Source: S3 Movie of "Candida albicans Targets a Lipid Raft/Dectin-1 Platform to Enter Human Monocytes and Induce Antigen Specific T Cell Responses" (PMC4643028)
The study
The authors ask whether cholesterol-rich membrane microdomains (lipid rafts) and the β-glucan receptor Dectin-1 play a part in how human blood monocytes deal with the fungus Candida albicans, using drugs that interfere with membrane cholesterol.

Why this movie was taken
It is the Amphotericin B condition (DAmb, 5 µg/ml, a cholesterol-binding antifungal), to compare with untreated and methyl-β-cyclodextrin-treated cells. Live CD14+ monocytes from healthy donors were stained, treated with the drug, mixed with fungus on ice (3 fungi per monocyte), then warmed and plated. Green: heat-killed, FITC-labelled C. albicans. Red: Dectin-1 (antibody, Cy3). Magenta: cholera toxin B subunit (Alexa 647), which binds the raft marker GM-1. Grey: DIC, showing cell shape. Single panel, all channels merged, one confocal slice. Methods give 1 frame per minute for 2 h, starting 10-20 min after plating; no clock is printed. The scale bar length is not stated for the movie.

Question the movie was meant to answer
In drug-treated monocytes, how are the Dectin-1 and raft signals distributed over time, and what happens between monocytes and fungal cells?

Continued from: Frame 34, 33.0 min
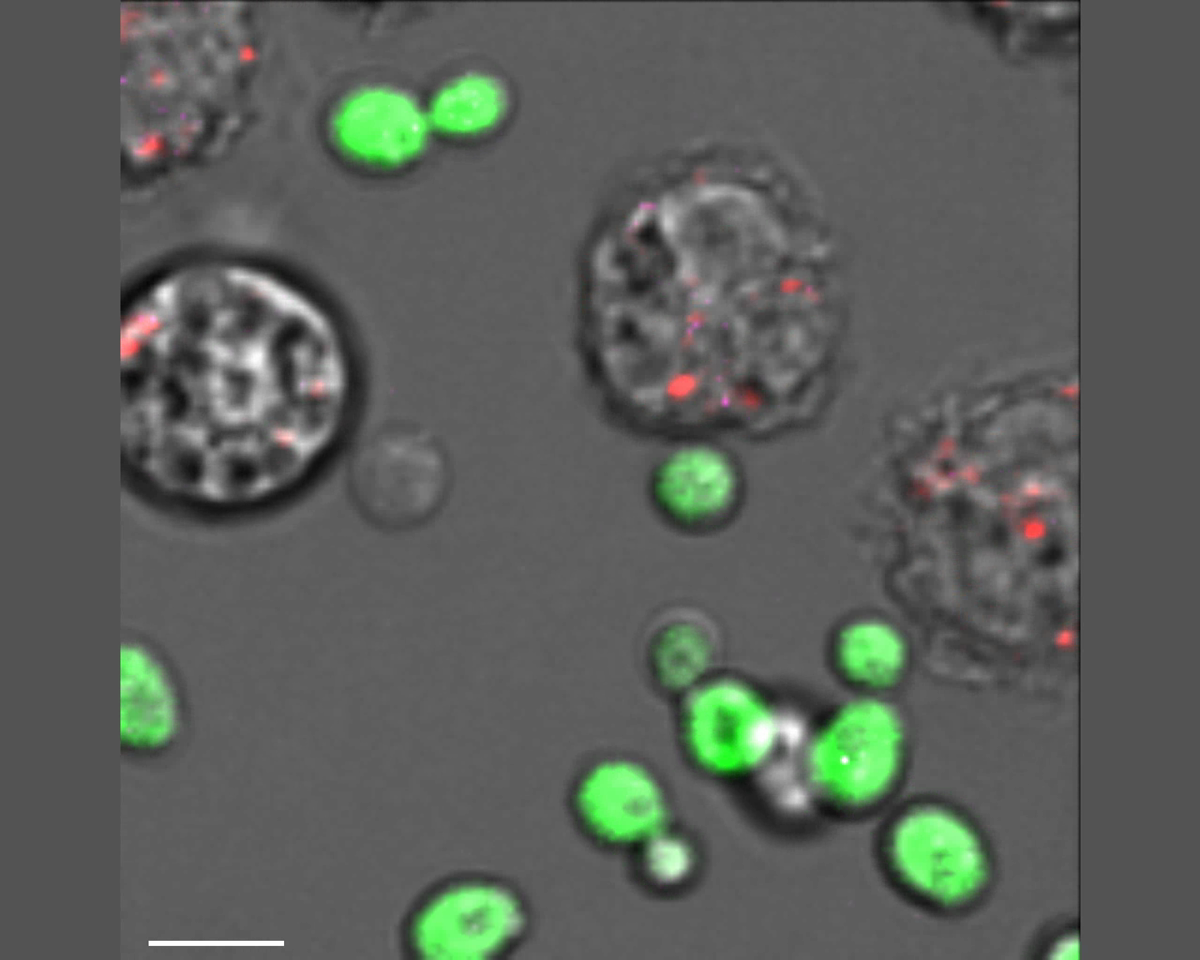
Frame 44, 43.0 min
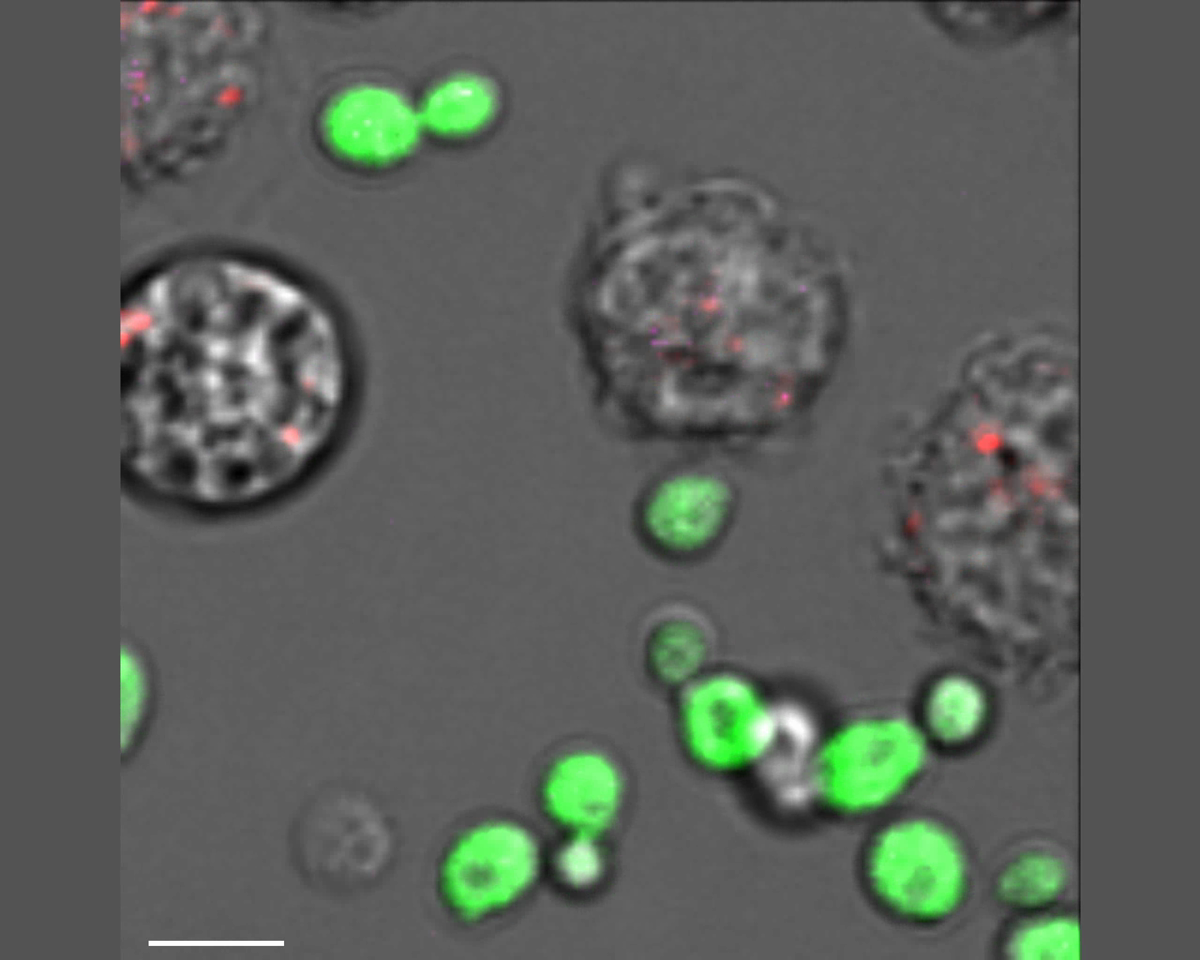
The central monocyte loses its hold on the lower yeast, so whatever joined them at 33 min was too weak to lead to capture. A clear gap opens by 35 min, and the yeast stays near the cell rather than following it, which weakens my earlier case for a tether. The yeast now jitters two to three times as widely as in the first 20 min, so the contact may have loosened it from the plate. The monocyte keeps probing: its lower side tapers almost to the yeast at 38 min, spreads a thin ruffle at 40 min, then sends a pointed process past it at 41 min. All have withdrawn by 43 min, without a cup or clear pull. Protrusion therefore still works; the missing step is probably firm adhesion or receptor engagement.

Dectin-1 disperses from the lower patch by 35 min, arguing against sustained trafficking toward the yeast. By 43 min small spots remain, one with cholera toxin near the lower edge, away from any contact.

The neighbour also meets yeast: at 36 min a lobe of its margin lies against a small yeast or bud, which loses its FITC signal and brightens in DIC, so it has probably tipped out of the slice. It is back by 37 min, uncaptured, and the neighbour's main Dectin-1 patches lie away from the contact.

A second FITC-negative body with Dectin-1 at 36-38 min supports membrane shedding, though its source is unknown.

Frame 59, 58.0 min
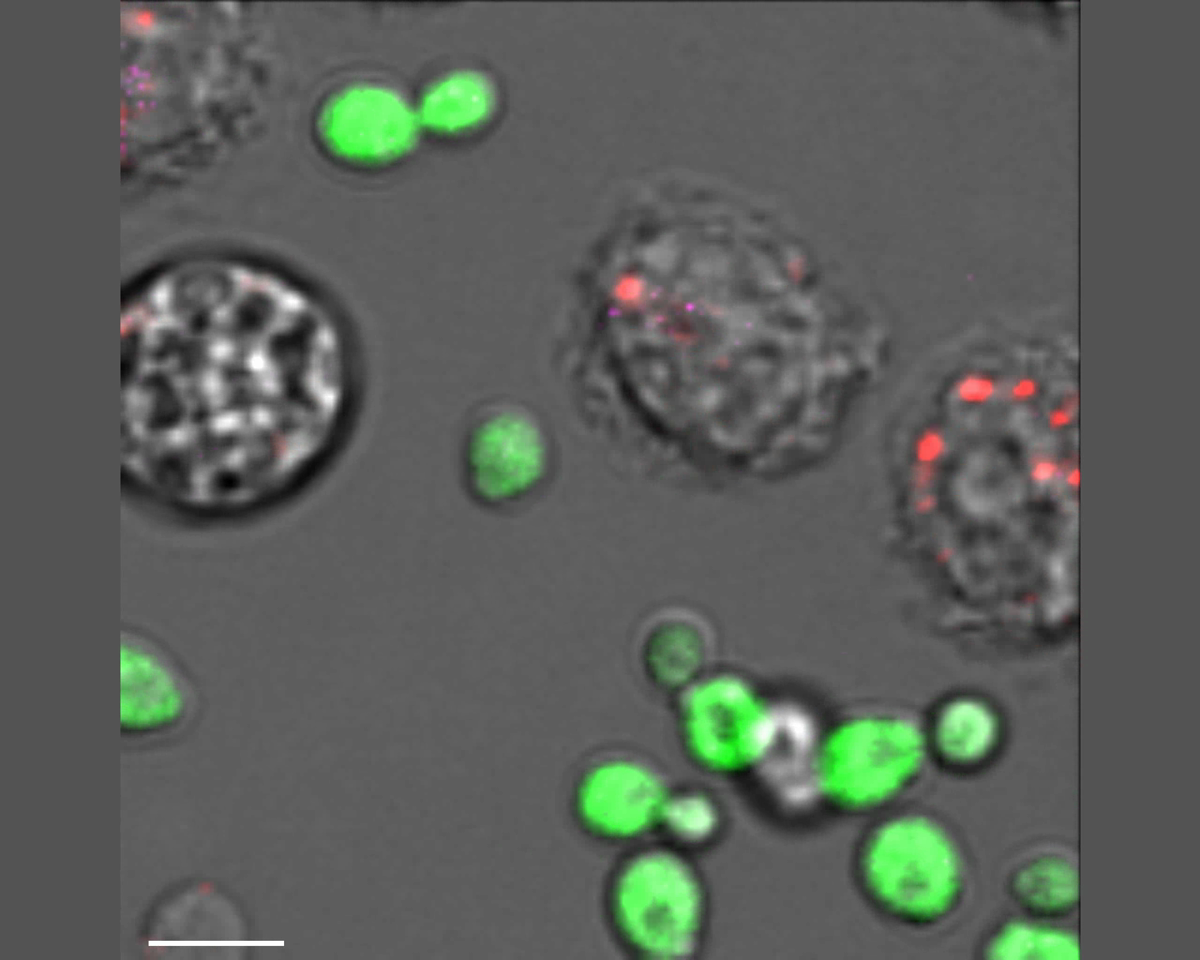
The central monocyte touches the lower yeast again but cannot keep it, and the yeast finally leaves. They close up by 46 min and meet at 48 min, when a bright Dectin-1 patch sits at the cell's lower edge, beside rather than under the contact. By 50 min a gap has reopened, while the monocyte ruffles on one side and raises a looped veil on the other. The yeast passes its flank at 56 min and by 58 min lies well away, toward the round cell. This mobility argues against lasting adhesion, and probably against a tether.

The Dectin-1 patch has cholera toxin beside it at 50 min. Dectin-1 spots then lie within the outline, and by 58 min a bright one sits near the upper flank, again with cholera toxin nearby. The pairing therefore recurs without yeast.

The neighbour meanwhile closes on a small yeast of the lower clump. At 54 min Dectin-1 forms a broad, bright band at its yeast-facing margin beside a protruding lobe, and at 57 min, when margin and yeast meet or nearly meet, a compact patch lies just behind. This could be local recruitment, but the receptor is not on the yeast surface, and by 58 min the yeast has swung away and Dectin-1 lies in several patches around the upper periphery.

The round cell's Dectin-1 dims gradually to about a third of its level at 43 min. Its interior stays sharp and almost motionless, so label fading, or its main patch slipping past the edge of view, is likelier than a focus change. Such stillness suggests a dead or dying cell.

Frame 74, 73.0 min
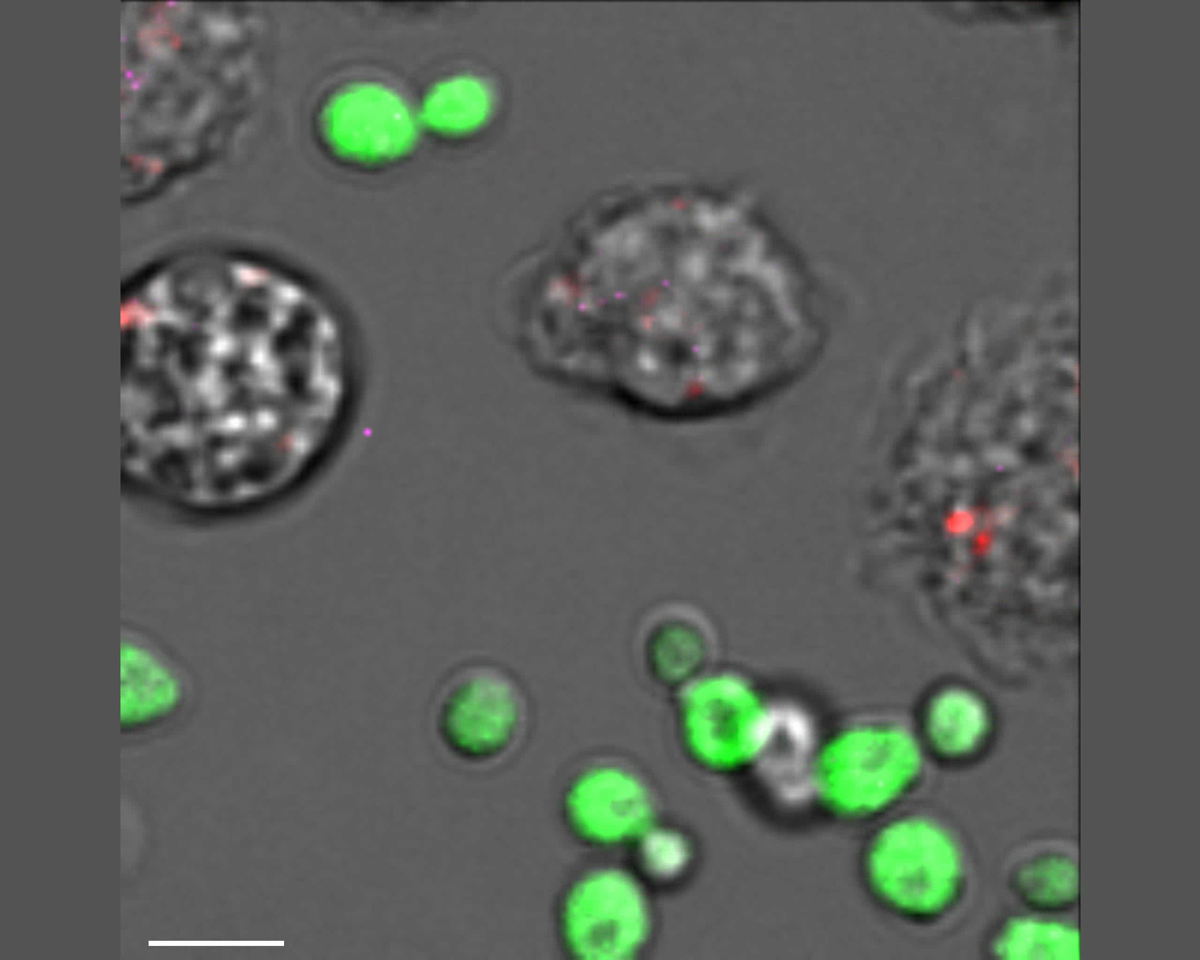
The neighbouring ruffled monocyte keeps probing the lower yeasts. By 63 min its margin again reaches the small yeast or bud, which loses its FITC signal and turns bright in DIC, so it has probably been tipped out of the slice. It tipped in the same way at 36 min, when this monocyte also lay against it, so a push is plausible. It could also have tilted by itself, since it swings freely around its larger partner in between. By 64 min the margin has withdrawn and the yeast is back in view, uncaptured. The monocyte's Dectin-1 lies on the yeast-facing side at 60-61 min, is down to weak spots at the encounter, and returns there as bright patches from 65 min onward. Its arrival does not track contact, so recruitment by touch is not supported.

The central monocyte keeps throwing out processes and veils, then broadens by 73 min, without touching yeast. Its Dectin-1 lines one flank at 66 min, then scatters into weak spots, with cholera toxin still nearby. The escaped yeast wanders freely, confirming it was not tethered.

The round cell's main Dectin-1 patch brightens slightly by 73 min but stays far below its starting level, and its interior still hardly moves.

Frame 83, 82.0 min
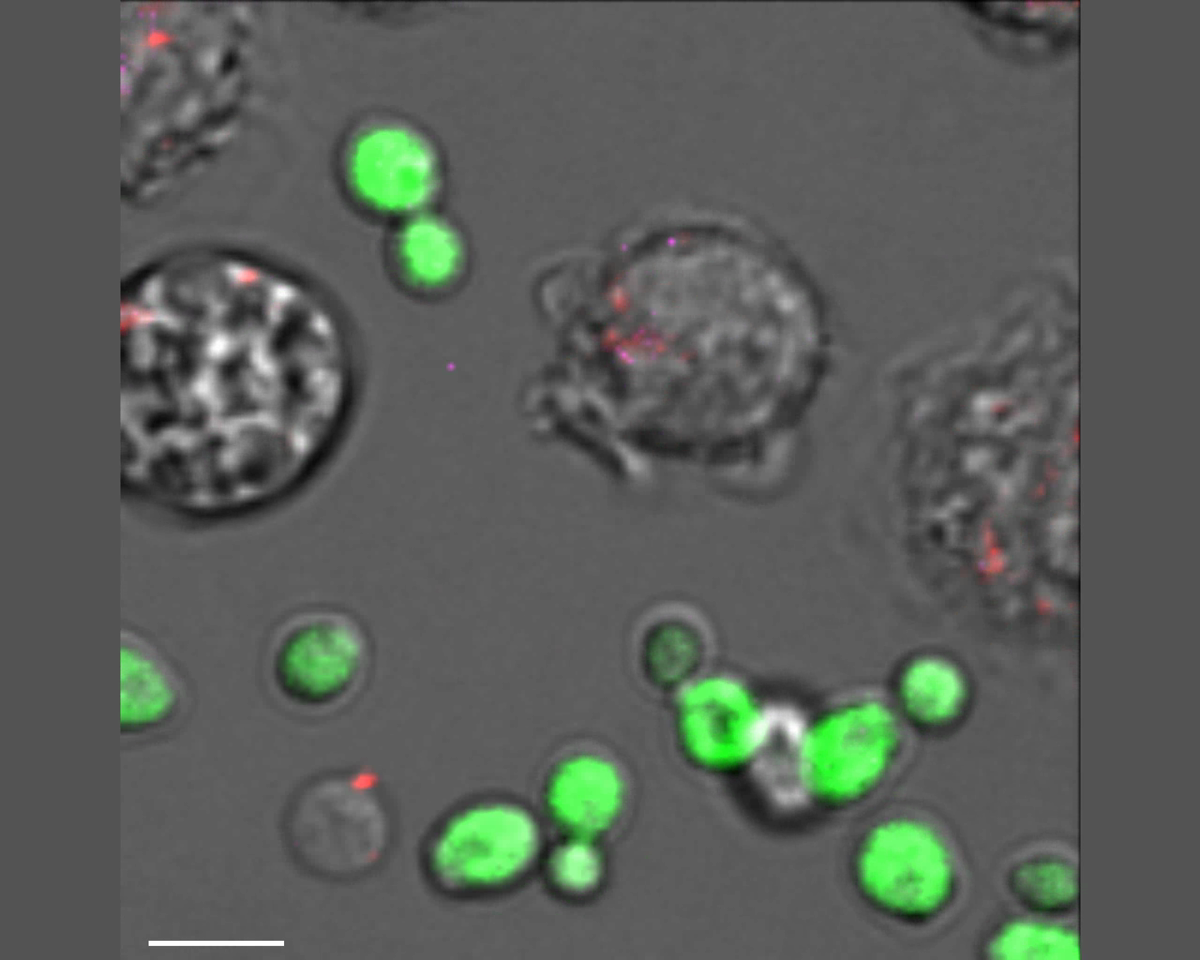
The central monocyte gathers Dectin-1 on the flank facing the round cell, again without a yeast there. One spot at 74 min becomes a larger patch by 76 min, a band along that flank at 78 min with cholera toxin beside and among it at 78-79 min, and a compact patch at 80 min. By 82 min it has broken into spots inside the outline, some mixed with cholera toxin. This is one of the clearest associations yet of receptor and GM-1 in this cell. Folded veils rise on the same side at 82 min while much of the remaining margin is smoother, so membrane flow or recycling may carry both markers there. Co-internalisation is also possible.

No yeast is captured, but a large budding pair that had kept its place and angle since the start breaks loose at 79 min and swings round by 82 min with no monocyte touching it. Settled yeasts can therefore come off the plate unaided. The wandering yeast loses its FITC signal and brightens in DIC at 76 min, then reappears by 77 min, and the small yeast below the neighbour partly does so at 78 min with a clear gap to that cell. Yeasts thus leave the slice without being pushed, which makes my earlier idea of a nudge by the neighbour less necessary. The neighbour's Dectin-1 splits and disperses, and a FITC-negative sphere returns with a bright Dectin-1 spot on its rim.

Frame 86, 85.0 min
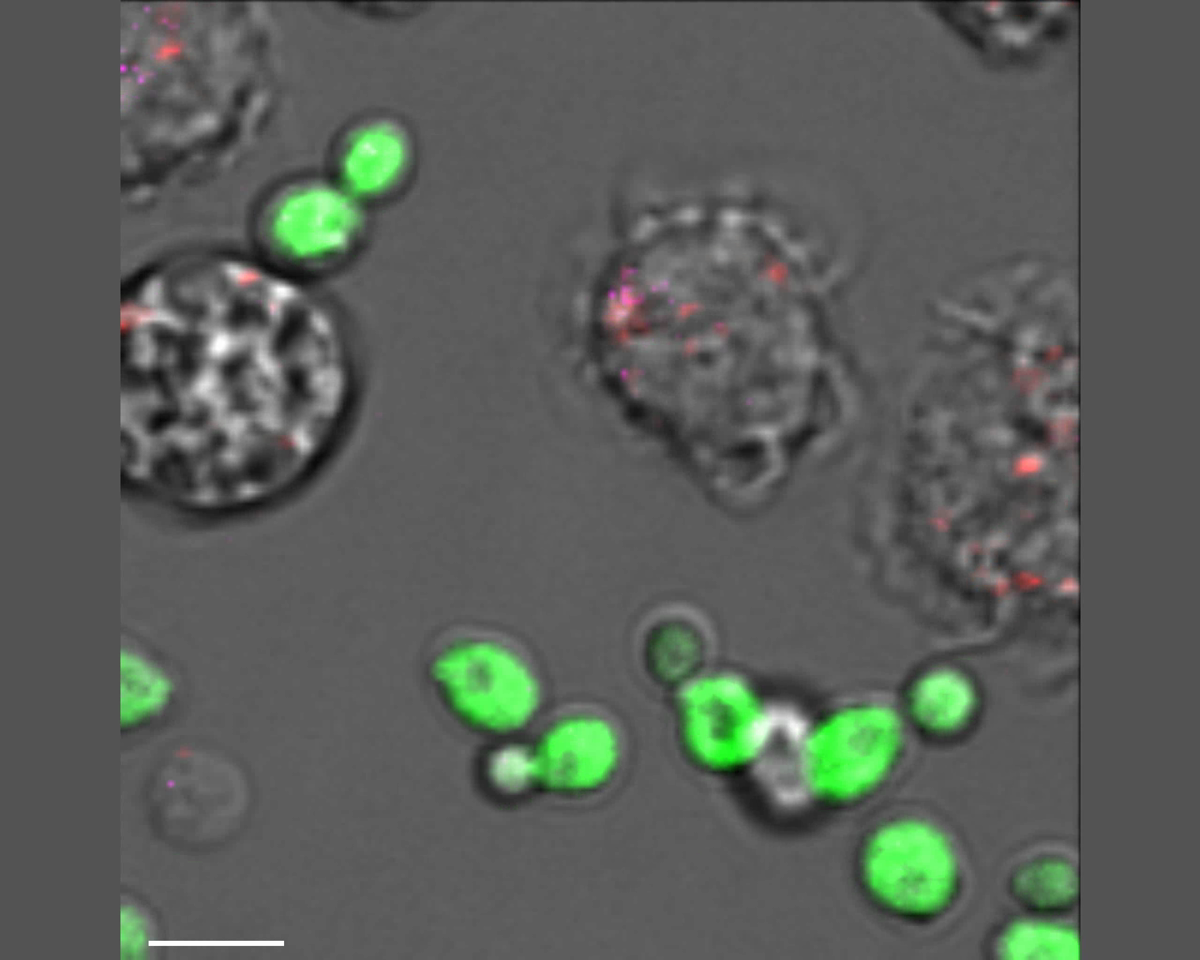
The central monocyte holds Dectin-1 and GM-1 together on the flank facing the round cell, so the break-up at 82 min was not a lasting dispersal. Cholera toxin spots mix with Dectin-1 at 83 min, condense into a bright patch against it at 84 min, and loosen by 85 min, when some Dectin-1 lies deeper and one spot sits on the opposite flank. Amphotericin B has therefore not abolished this association, although the antibody and multivalent toxin could themselves cluster their targets. Protrusion does not follow the markers: ruffles at 83 min give way to a looped process on the opposite side at 84 min, then a folded veil toward the yeasts at 85 min, short of contact.

The budding pair reaches the round cell by 84 min, probably by drift, without a cup; that cell's nearby Dectin-1 spot was already there. The neighbour's Dectin-1 regroups and splits again as its margin spreads close to a small yeast. The FITC-negative sphere now shows a cholera toxin spot, which supports shed monocyte membrane.

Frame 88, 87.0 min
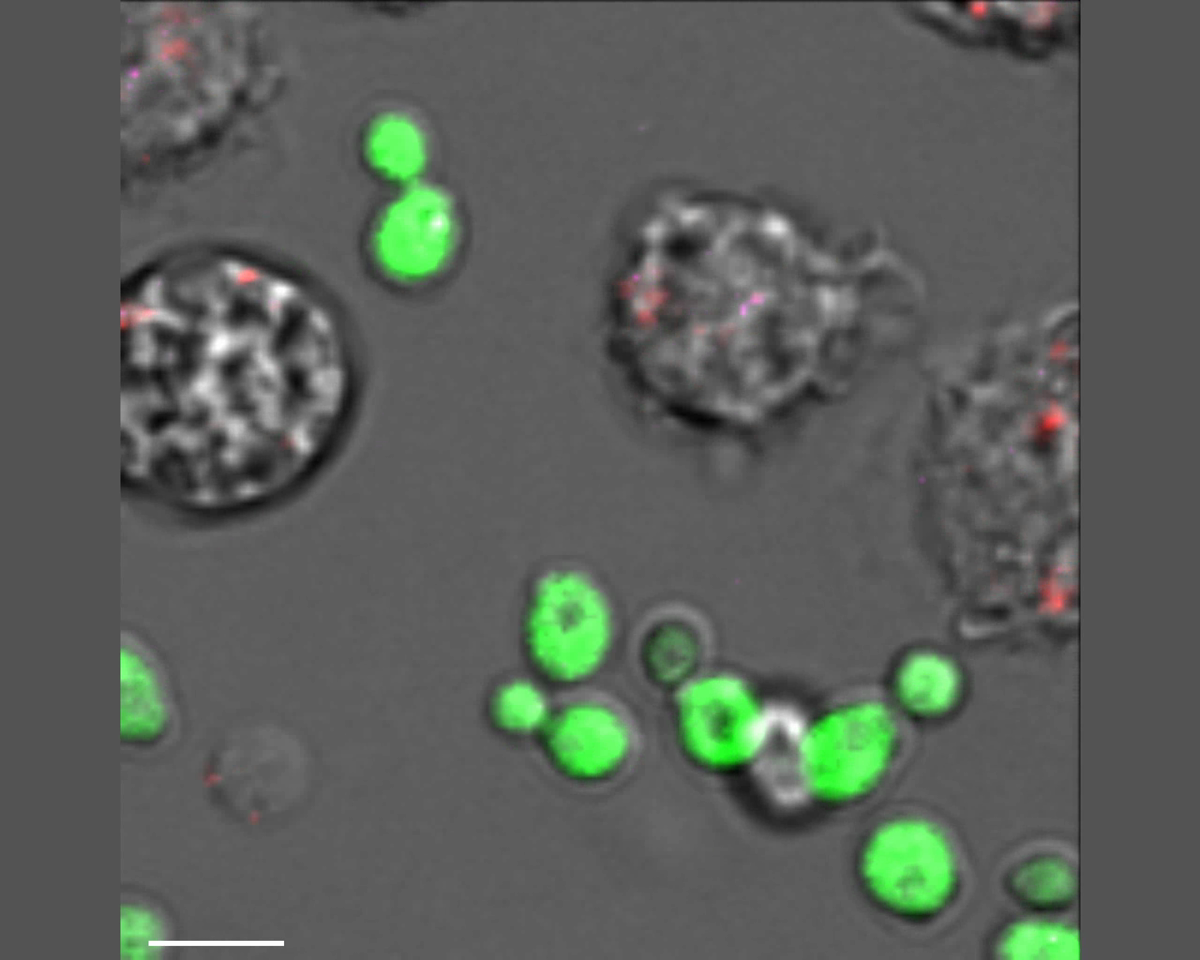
The central monocyte pulls in its yeast-facing veil and sends membrane elsewhere, while its Dectin-1 and GM-1 partly separate. Folds rise along its upper margin by 86 min. By 87 min the body is more compact, with a looped veil reaching toward the ruffled neighbour, away from any yeast. Dectin-1 spreads into a band and a lower spot along the flank facing the round cell at 86 min, then regroups there at 87 min. Cholera toxin at this flank falls to small traces, and a short streak of it appears deep within the outline. GM-1 may have been internalised apart from the receptor, or the streak may lie on membrane newly in the slice. The association seen at 83-85 min was therefore brief.

The budding pair separates from the round cell by 86 min and drifts off, so that contact was not adhesive. The neighbour's margin draws back and its Dectin-1 gathers into two main patches, still without capture.

